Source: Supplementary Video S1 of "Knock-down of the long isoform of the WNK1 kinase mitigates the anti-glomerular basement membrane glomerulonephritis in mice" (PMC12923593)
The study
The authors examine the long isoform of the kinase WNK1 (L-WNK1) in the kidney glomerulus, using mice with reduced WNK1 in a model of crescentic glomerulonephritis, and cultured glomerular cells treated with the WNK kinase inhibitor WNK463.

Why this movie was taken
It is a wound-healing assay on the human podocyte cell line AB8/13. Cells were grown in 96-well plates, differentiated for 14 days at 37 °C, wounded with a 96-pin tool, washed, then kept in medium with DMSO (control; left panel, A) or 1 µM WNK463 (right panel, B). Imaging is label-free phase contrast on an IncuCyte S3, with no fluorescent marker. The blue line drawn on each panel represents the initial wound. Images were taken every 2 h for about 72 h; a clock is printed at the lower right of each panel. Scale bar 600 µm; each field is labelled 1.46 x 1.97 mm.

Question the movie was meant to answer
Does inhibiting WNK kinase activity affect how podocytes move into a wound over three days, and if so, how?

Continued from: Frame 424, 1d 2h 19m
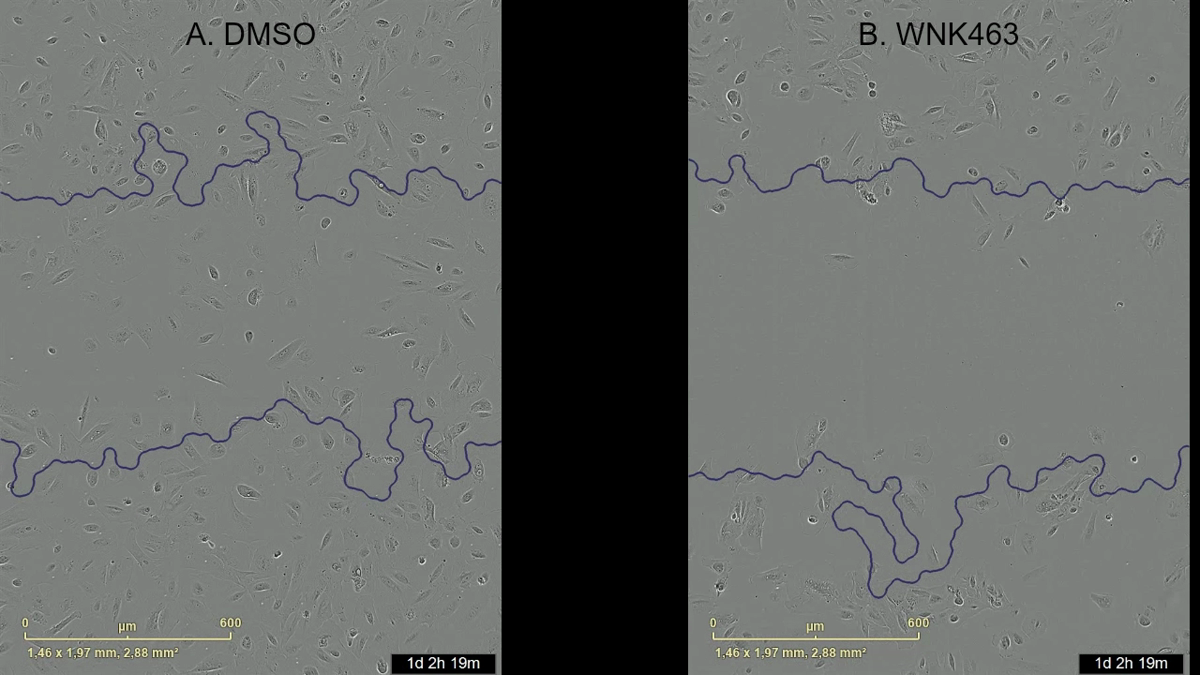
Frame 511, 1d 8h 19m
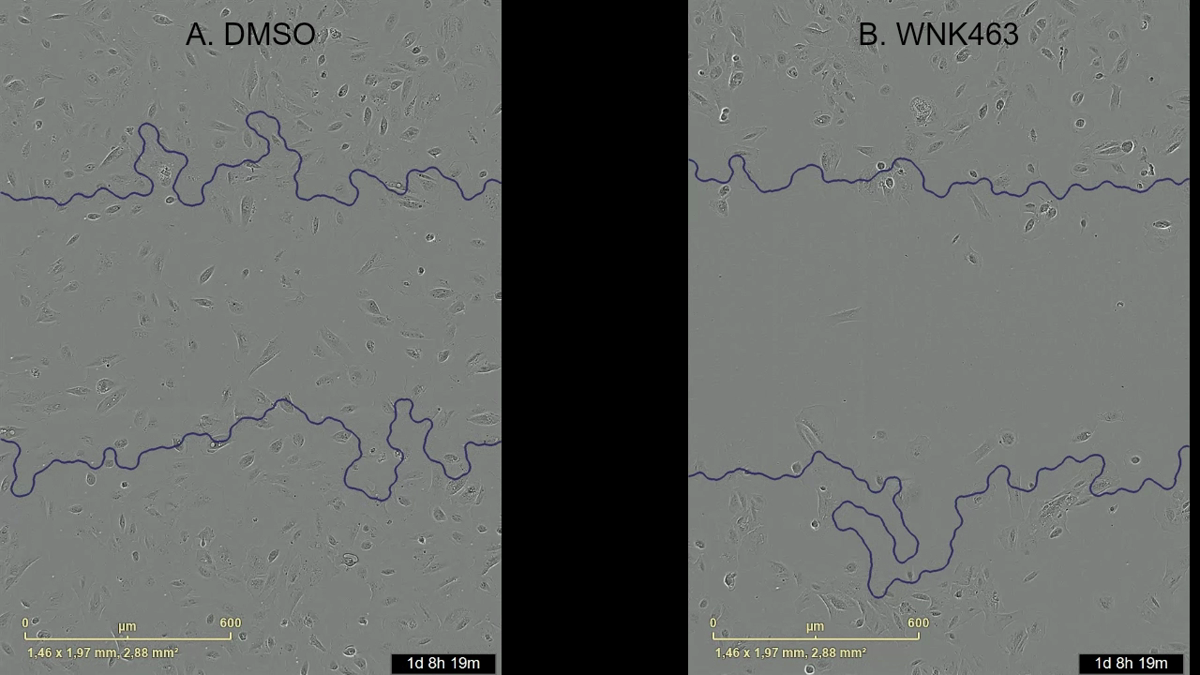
The control podocytes have gone from invading to redistributing: scattered single cells now occupy the whole gap, more sparsely than behind the borders, and no wide bare strip remains. Their axes keep changing. A spindle lying along the wound near the lower border seems to have turned across it within two hours while shifting back toward that border, though sampling leaves its identity uncertain. Movement without a shared direction evens out density, so gap width has become a poor measure of their activity.

The WNK463-treated population still recruits few cells, yet the spindle that had entered by 26 h probably advanced another 175 µm, to almost 400 µm past its line, and is now foremost. It rounded during its fastest step, near 35–40 µm/h, then elongated again and averaged about 30 µm/h. The former foremost cell, if followed correctly, slid along the wound and back toward the upper line. An inhibited cell can therefore cycle shape and persist, but such cells are exceptions: the thin spindle inside the upper line and several cells beyond the lower border have stayed in place, and another lower-border cell stretched into a broad spindle almost without moving. The bright pair at the upper line now sits among several compact, attached cells, which argues against simple detachment but does not establish division.

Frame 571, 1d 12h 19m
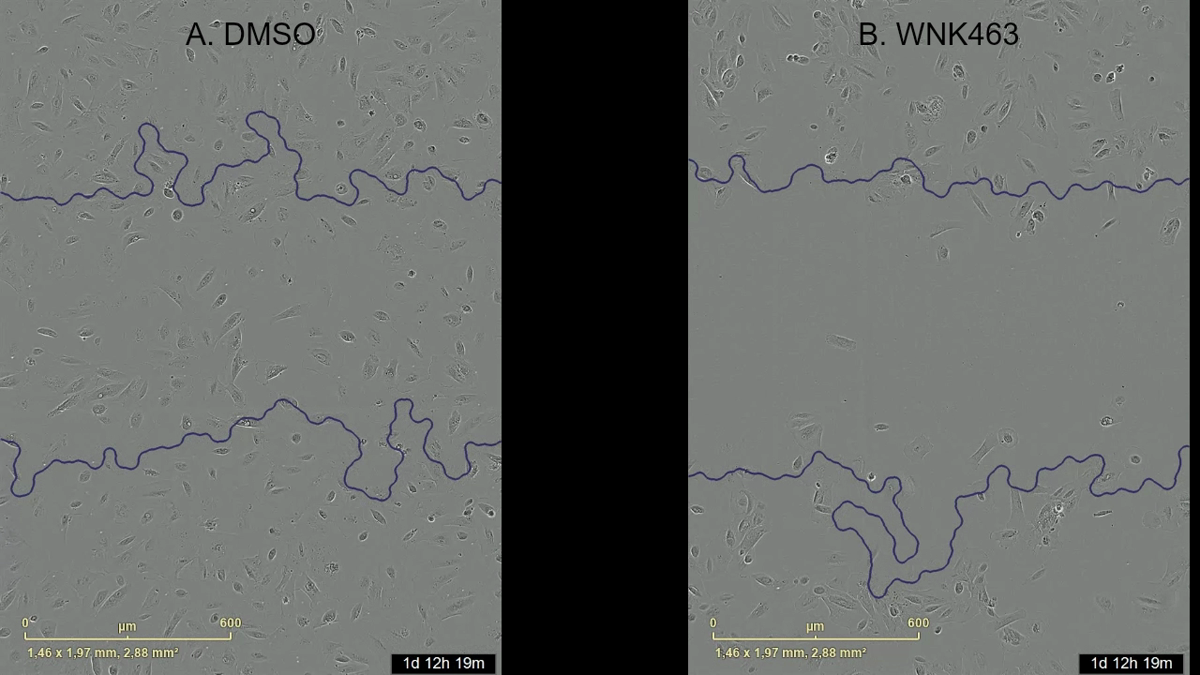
The control podocytes keep redistributing inside the filled gap. Several spindles now touch or nearly touch, roughly end to end across its lower half, and others cluster beside the lower border, leaving sparser patches in the upper part. Such contacts could guide polarity locally, but no sheet forms, and chance encounters would look the same. A few cells near the upper border are rounded, which cannot separate division from stress or passing retraction.

The WNK463-treated podocytes still supply few invaders. The foremost one reoriented for two hours with little inward gain, then gained about 70–80 µm, near 40 µm/h, and contracted into a shorter body lying along the wound. A second spindle, nearer the upper edge, moved about 90 µm, almost all sideways. Isolated cells sit up to roughly 150 µm beyond the lower border, but several have kept those places for ten hours or more, so they show little fresh recruitment. A few inhibited cells therefore still move in bursts; the gap stays mostly bare because most cells hardly move and some of the movement is not inward.

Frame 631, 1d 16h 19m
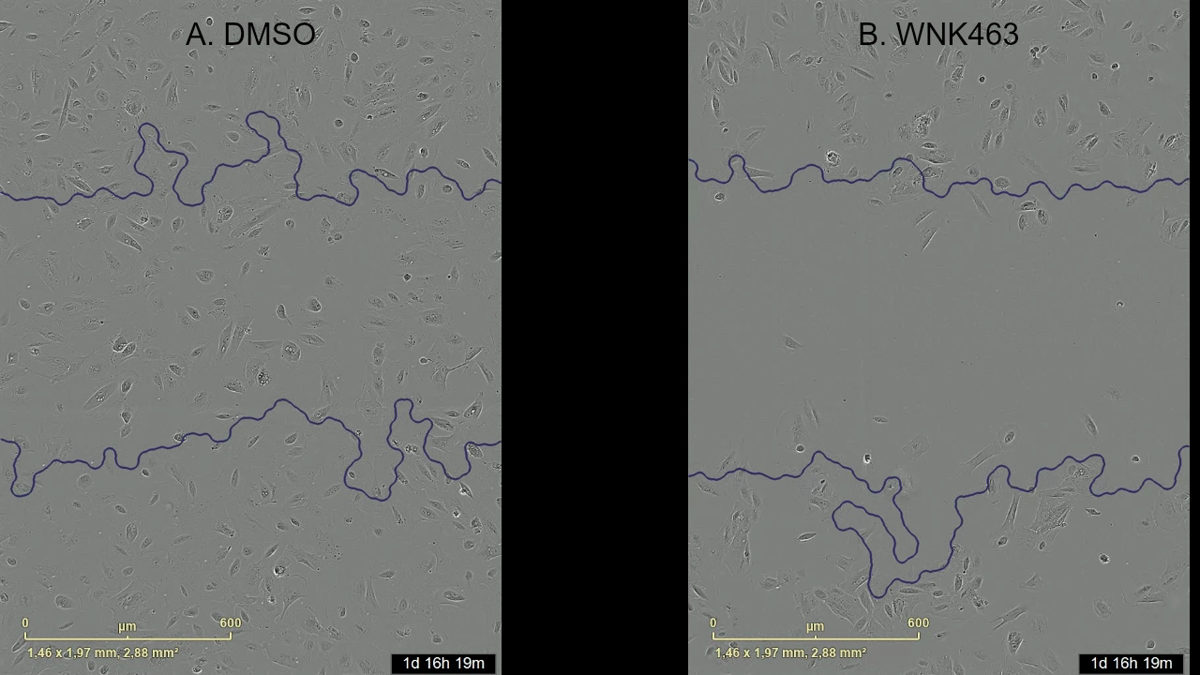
The control podocytes are still mixing without forming a sheet. The contacts in the lower gap have loosened into separate, differently oriented spindles and broad cells, so the earlier end-to-end arrangement was probably transient. Under the upper border, cells that looked sparse before now include several long spindles lying obliquely, one about 160 µm long two hours ago and no longer recognisable now. Rapid cycles of stretching and recoil fit protrusion outpacing rear release. A few cells look granular, perhaps stressed.

The WNK463-treated podocytes remain motile but gain almost no ground. The foremost one crawled about 150 µm along the wound, near 40 µm/h, with essentially no inward gain; nothing blocks its path, so it simply lacks inward direction. The second spindle slipped some 50 µm back toward the upper edge, where another spindle now lies beside it. Invaders past the lower border changed shape nearly in place, leaving few recruits to widen the occupied zone.

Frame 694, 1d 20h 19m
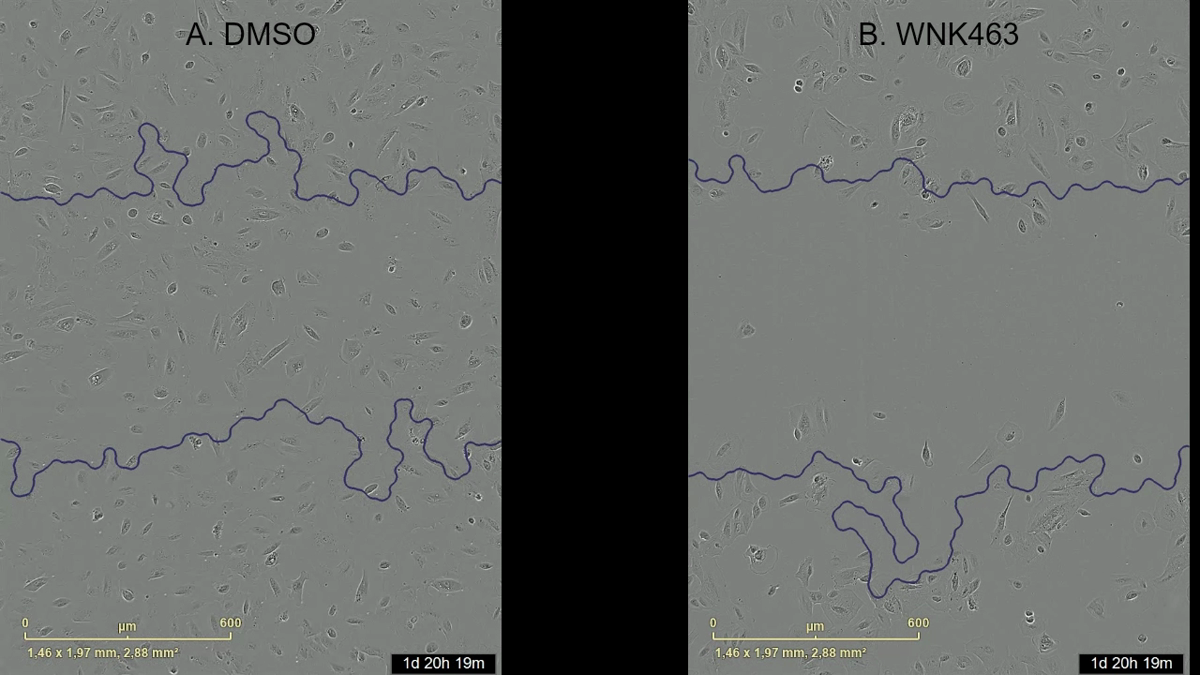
The control podocytes keep exchanging shapes and places in a filled gap, with no layer forming. The cell that held branched processes over 100 µm across near the lower border lost them within two hours, leaving compact cells nearby; probable retraction shows how briefly such adhesions hold. A granular cell nearby apparently reflattened in place, so granularity need not mean death. By the end, a new oblique spindle lies in mid-gap and density looks fairly even.

The foremost WNK463-treated podocyte crawled another 130 µm along the wound at about 30–35 µm/h, in nearly one direction, drifting some 40 µm back toward the upper edge. It compacted, then respread. This cell can hold a direction, just not inward, so lost persistence alone cannot explain the deficit. A few more cells lie beyond the lower border, mostly within 200 µm, while upper-edge cells remain close to their line. Slow recruitment continues, but the centre stays almost bare.

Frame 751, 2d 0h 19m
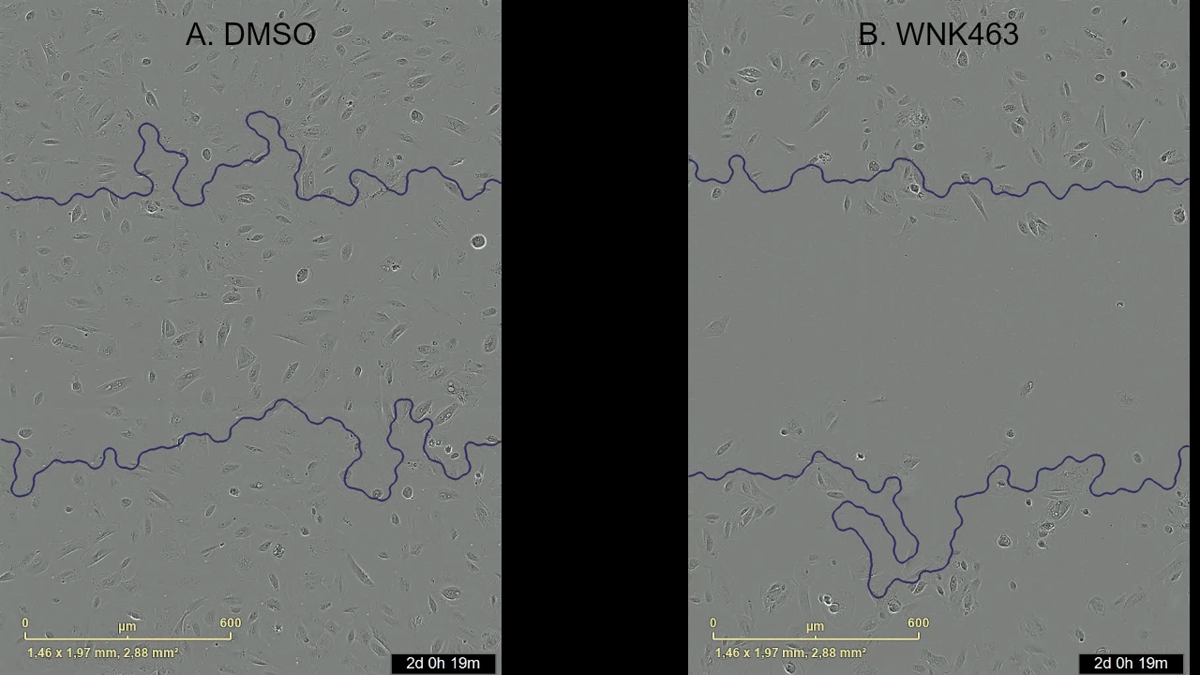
The control podocytes keep redistributing, and a minority now look stressed. The long mid-gap spindle lost its shape within two hours, and the gap stays evenly occupied. By the lower border, bright granular cells drew together and then separated into several compact bodies. Another granular cell farther behind stretched, then rounded up in almost the same place. Blebbing and early death fit, as does a failed or strong retraction. A large, haloed round cell has appeared in the upper gap; it may be dividing, detaching or floating, and one time point cannot decide.

Among the WNK463-treated podocytes, the foremost cell continued along the wound for about 85 µm, slowing from near 30 to 10–15 µm/h as it spread thin, with no clear inward gain. A lower-border spindle crawled obliquely inward about 110 µm at a steady 25–30 µm/h, reaching almost 300 µm past its line. An inhibited cell can therefore persist inward too. These two are exceptions: the spindle and small cell group inside the upper line, and most isolated cells beyond the lower one, hardly moved, so a slowed population with few followers explains the deficit better than rare entry alone.

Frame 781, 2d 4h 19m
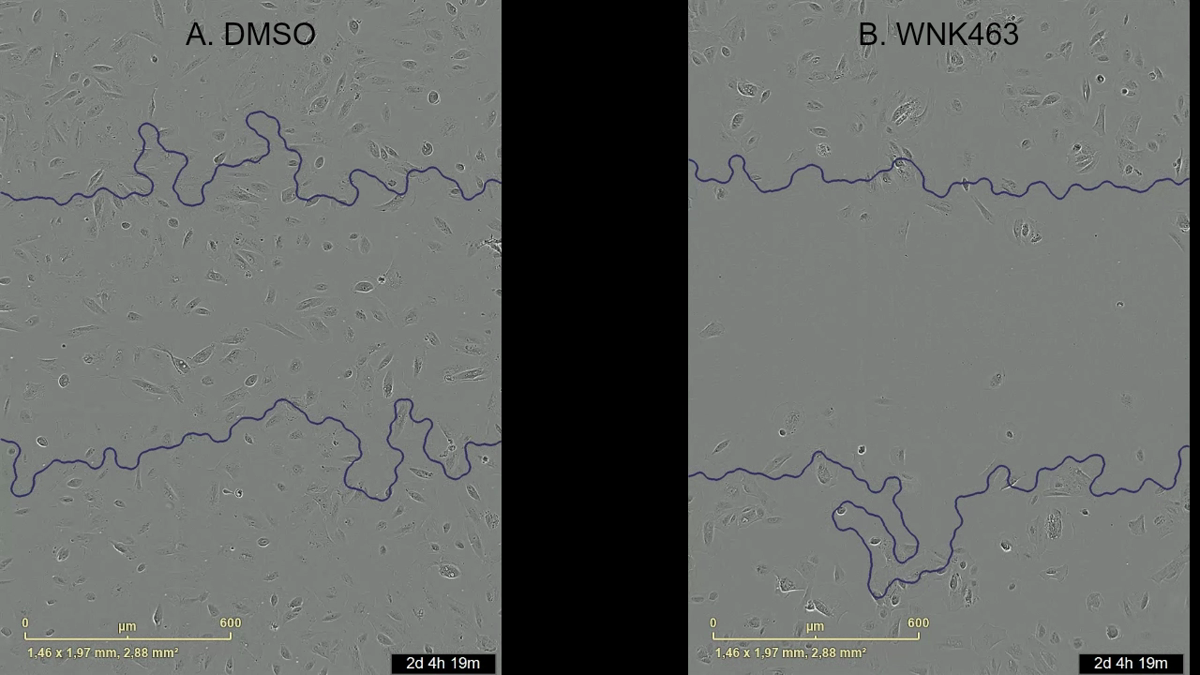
The control podocytes remain a dispersed, reshaping population in which the stressed minority has not grown. The haloed round cell is gone and no clear daughter pair marks its place. A bright, irregular structure about 40 µm away could be the same cell collapsing or respreading; floating off is equally possible, so division gains no support. Beside the lower border, most of the compact bodies are gone and a flatter cell occupies the notch, by reattachment, detachment or replacement. A cell with a long, thin tail has appeared in the lower gap, probably from slow rear release.

The foremost WNK463-treated podocyte has essentially stopped, moving only about 10–15 µm in four hours with open space around it. The lower spindle, if followed correctly, moved about 90 µm, near 22 µm/h, but largely along the wound with only about 20 µm inward. Its inward persistence was therefore temporary. Cells at both edges still change shape, yet add few recruits, and the centre stays almost bare.

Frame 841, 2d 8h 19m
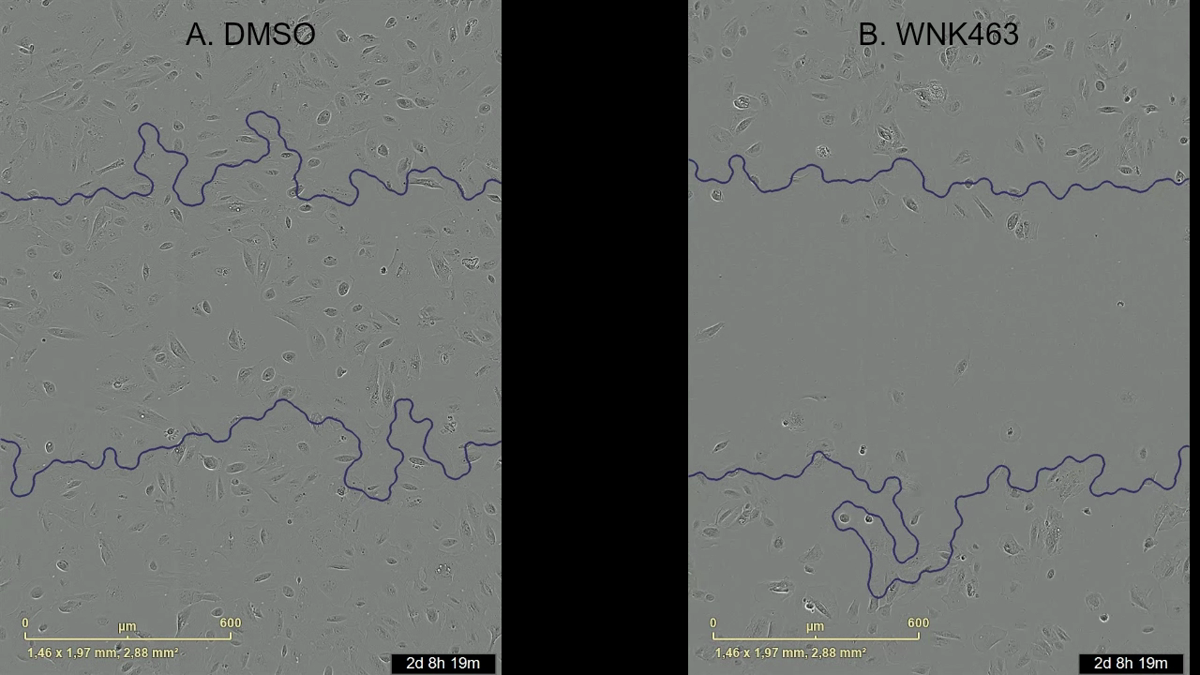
The control podocytes still exchange shapes and positions in a filled gap, with stress confined to a few cells. The long-tailed cell in the lower gap is no longer recognisable after two hours, and compact cells lie nearby; probably it released its rear and recoiled. In the lower-border notch, the flatter cell gave way to a cluster of bright, round bodies that persisted as little cell body remained around them. This favours blebbing or death over the lasting reattachment I allowed earlier, though floating debris is possible.

The foremost WNK463-treated podocyte has stayed put for four more hours, narrowing without advancing. The lower spindle crawled on at a steady 25–30 µm/h, about 105 µm along the wound and 30–40 µm inward. Inhibited cells can thus differ sharply in activity at the same time. Most upper-edge cells still sit within about 100 µm of their line and few have joined these two, so scarce recruitment keeps the centre nearly empty.

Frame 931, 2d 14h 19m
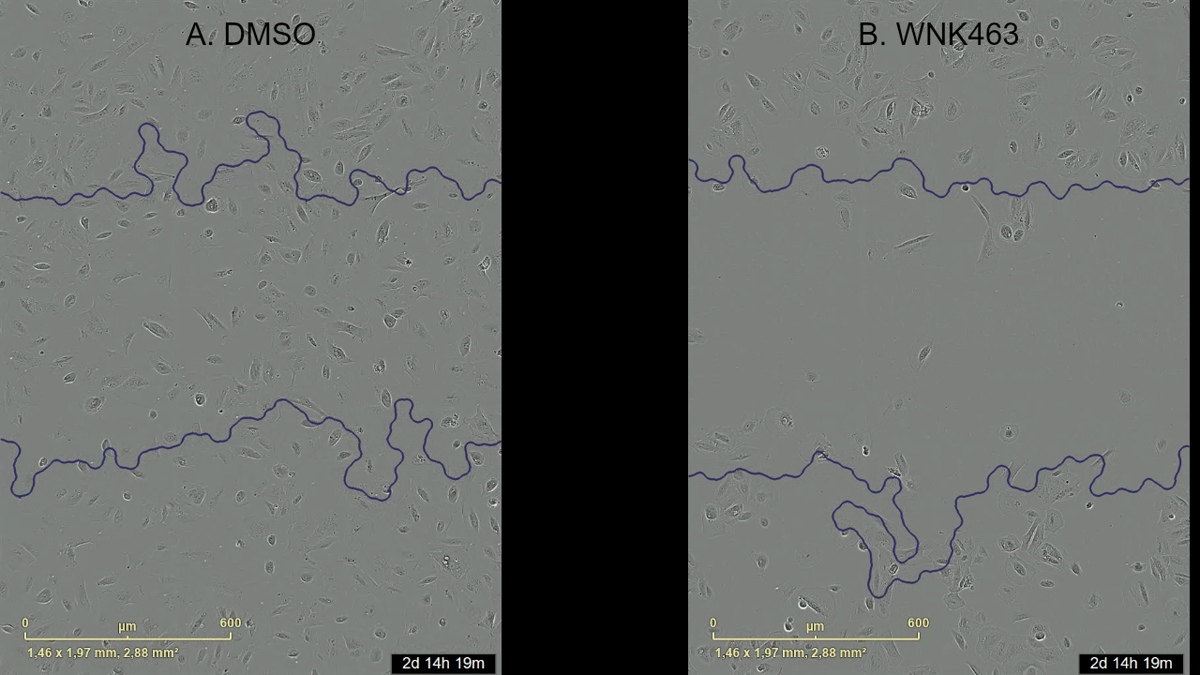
The control podocytes still reshape and exchange places without forming a layer. A broad, fan-like cell in the lower gap, visible at two successive time points, had disappeared by the next, leaving narrower cells nearby; its lamella probably lost its adhesions and recoiled. A branched cell about 170 µm long now crosses the upper border, probably newly spread there. A few granular cells persist, but stress has not spread.

The foremost WNK463-treated podocyte is still attached but now lies half outside the field; in six hours it shifted at most about 50 µm along the wound. The lower spindle, if followed correctly, moved about 110 µm along the wound and only 35 µm inward, averaging near 20 µm/h. Upper-edge invaders are active too: one is now a long spindle about 180 µm in, and a neighbouring group includes a cell with a long process touching a spindle that has stayed in place for many hours. They remodel more than they advance, leaving the centre almost bare after 62 hours. A population in which most cells hardly move, with a few exceptions, fits this better than rare entry by otherwise normal cells.

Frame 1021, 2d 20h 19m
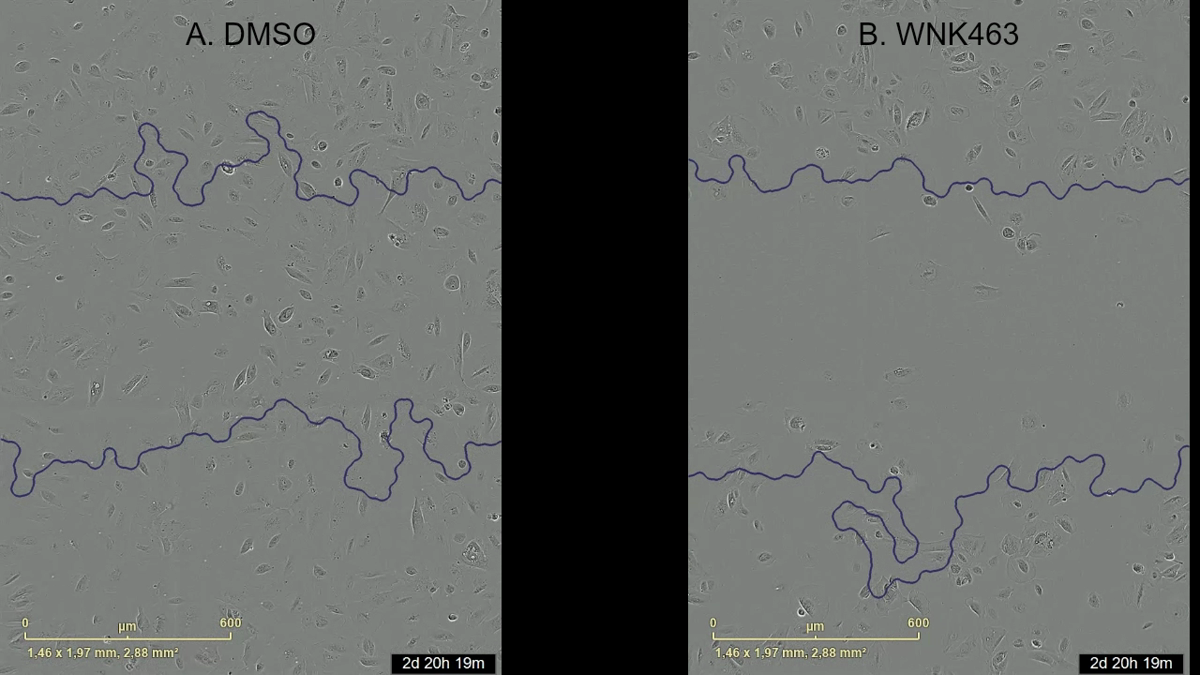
The control podocytes still wander through a filled gap without a layer forming, and movement out of it now occurs as well as movement in. A compact cell at the true upper starting edge, allowing for the offset of the drawn line, crawled about 120 µm away from the gap at a fairly steady 20 µm/h, as expected when crowding is even and no free edge sets direction. The branched cell on that border is no longer recognisable; long oblique spindles lie there instead.

The WNK463-treated podocytes remain motile in a few cells, which lose ground as often as they gain it. The lower spindle, if followed correctly, stretched while moving sideways, then compacted and slipped about 50 µm back toward its border. The long-process cell near the upper edge apparently released its neighbour, crawled about 100 µm inward in two hours, and then lay along the wound almost 300 µm in with little further movement; the spindle it had touched did not move. At 68 hours the centre is almost bare. In mouse podocytes WNK inhibition reduces lamellipodia (PMC7884762), and WNK1 activity governs myosin II and new focal adhesions (PMC12892244). Either change could slow cells here, as could weaker ion-driven swelling of protrusions, but this movie cannot test them.

